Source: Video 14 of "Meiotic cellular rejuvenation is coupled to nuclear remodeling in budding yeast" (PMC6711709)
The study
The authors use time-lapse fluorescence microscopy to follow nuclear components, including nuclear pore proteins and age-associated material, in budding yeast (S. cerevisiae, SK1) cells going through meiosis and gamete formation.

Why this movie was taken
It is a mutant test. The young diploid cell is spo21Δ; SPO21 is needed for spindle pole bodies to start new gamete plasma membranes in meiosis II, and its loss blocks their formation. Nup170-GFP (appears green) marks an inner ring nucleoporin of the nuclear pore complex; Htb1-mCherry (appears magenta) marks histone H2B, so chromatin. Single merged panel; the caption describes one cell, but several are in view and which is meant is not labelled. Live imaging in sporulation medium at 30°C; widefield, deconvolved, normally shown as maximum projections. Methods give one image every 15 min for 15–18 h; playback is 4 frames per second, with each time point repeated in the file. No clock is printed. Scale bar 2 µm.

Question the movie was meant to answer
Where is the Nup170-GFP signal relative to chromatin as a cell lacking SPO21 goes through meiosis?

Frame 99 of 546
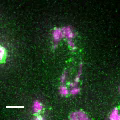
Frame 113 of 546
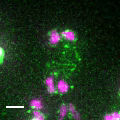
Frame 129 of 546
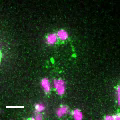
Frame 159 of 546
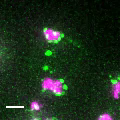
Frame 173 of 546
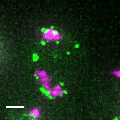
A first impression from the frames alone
Nup170 left between the nuclei appears to be drawn back along beaded strands. Seen: strands at 113 become foci at 124-129; a beaded trail runs toward an upper nucleus at 129; a tuft builds under the upper pair at 139; strands reach toward both pairs at 155. Inference: leftover envelope may remain connected and retract when no gamete membrane seals off the lobe. This would make the membrane a barrier that prevents recapture as well as a sorter. New assembly at the nuclei or random encounters could look similar.

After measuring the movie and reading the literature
Leftover pores clump, then leave the cell's middle
In one yeast cell that cannot build gamete membranes, nuclear pore protein stretched between the separating nuclei clumps and over about four hours clears from the middle to lie beside the nuclei, but the film cannot show whether strands pulled it there or whether a missing membrane allowed it.

The tests that would decide this cannot be run here. Identity of the molecules needs photoconversion or tag switching, continuity needs FRAP or a membrane marker, and the barrier needs several spo21-delta cells beside wild type. There is one complete mutant cell, imaged every 15 min.

Yeast gamete nuclei normally leave most core pore proteins outside the new gamete membranes. In this cell those membranes do not form, and the first reader saw leftover Nup170 apparently drawn back along beaded strands.

The sequence is there, in 1 of 1 cell and seven distinct images: strands at +45 min, foci by +75, a trail toward an upper nucleus at +75, a tuft below that pair at +90 to +105, and a strand at +120. Evidence that the strands connect is weak. Five of 18 focus-to-nucleus links are nominally brighter than random paths, and none survives correction. One of two followed foci nears the nuclei within the window.

The share of Nup170 close to chromatin rises from 0.45 to 0.59, and rises in 36 of 36 analysis settings. It then drops below its starting value in all 36 by +180. The middle of the cell does empty, from 0.364 to 0.025 of the signal by +270, unevenly, with rebounds at +120 and +195. Whole-cell signal is near flat during the window but not outside it. Coalescence followed by movement or displacement toward the poles fits best. This is inference: loss in the middle with new assembly at nuclei could look alike.

Wild type gives no clean control. Three of three nuclei clear of the excluded mass brighten after a minimum, from 27-30 to 38-49 units, despite membranes; measured from one image earlier the rise is slight. The wild-type mass persists for hours, whereas the mutant middle clears by about +210. That contrast favours the reader, but it is one cell of each kind, and cause is untested.

The source prints this cell to +90 min in Fig 8A without comment on the foci, and leaves return versus synthesis and a membrane barrier open. The nearest other paper, PMC7529410, scores spo21-delta at 30 min, reports spread without aggregation, and proposes that prospore membranes confine old pores. What is left is a later time course in one cell.

Verdict: clumping and late clearance are seen. Drawing back along strands, re-entry into nuclei and a membrane barrier are untested.

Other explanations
1. Retraction of a connected envelope lobe into nuclei (about 18%). For: near-chromatin rise in 36 of 36 settings; 1 of 2 followed foci approaches; 5 of 18 links nominally above chance; the middle finally clears. Against: 0 of 18 links survive correction; the gain is lost by +180 in 36 of 36 settings; 1 of 2 foci does not retract in the window.
2. New assembly at nuclei with separate loss of the middle pool (about 20%). For: in wild type, 3 of 3 nuclei clear of the excluded mass rise from 27-30 to 38, 46 and 49 units in five images despite membranes. Against: they were 36-38 one image before that minimum, so the rise from then is only about 1.0-1.3-fold; the mutant whole-cell signal does not grow from +45 to +135, though bleaching could hide synthesis.
3. Geometry or focus as the sole cause (about 7%): 1 um z steps, projection; jumps of 0.07 between images are half the median gain. Unlikely to explain the lasting clearance of the middle after +210.

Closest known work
Nearest: PMC6711709 (opened): same cell to +90 min; leaves return versus synthesis open for wild type. PMC7529410 (passages opened): Pom34-GFP in spo21-delta, scored 30 min into meiosis II, 'largely spread out throughout the nuclear periphery without any evidence of aggregation'; proposes that prospore membranes push or confine old pores and hinder migration into gamete nuclei, so the barrier idea is in print. PMC9754704 (passages opened): basket nucleoporins return from a pre-existing pool (Nup2 RITE); core pores stay excluded; core return in spo21-delta not addressed in the passages read. Left as new: in one cell, later clumping (+60 min on) and clearance from the middle (by about +210 min). The King and Unal 2020 review could not be opened.

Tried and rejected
Corrected after rechecking: my earlier statement that clumps mostly stay put is wrong beyond +195 min. My earlier wild-type figures (28-29 to 45-46, about 1.6-fold) picked one nucleus; the full set is 3 clear nuclei, 27-30 to 38/46/49, and 36-38 one image earlier, so this control is weak. Wild-type near-chromatin share (0.11 to 0.33) is inflated by a nucleus over the mass, and still stays below the mutant 0.45-0.59. Repeated frames removed. Saturation: 2-5 green pixels before +135, but 33 at +135, so that endpoint is slightly clipped. Single-threshold artefact: rejected by 36 of 36 settings.

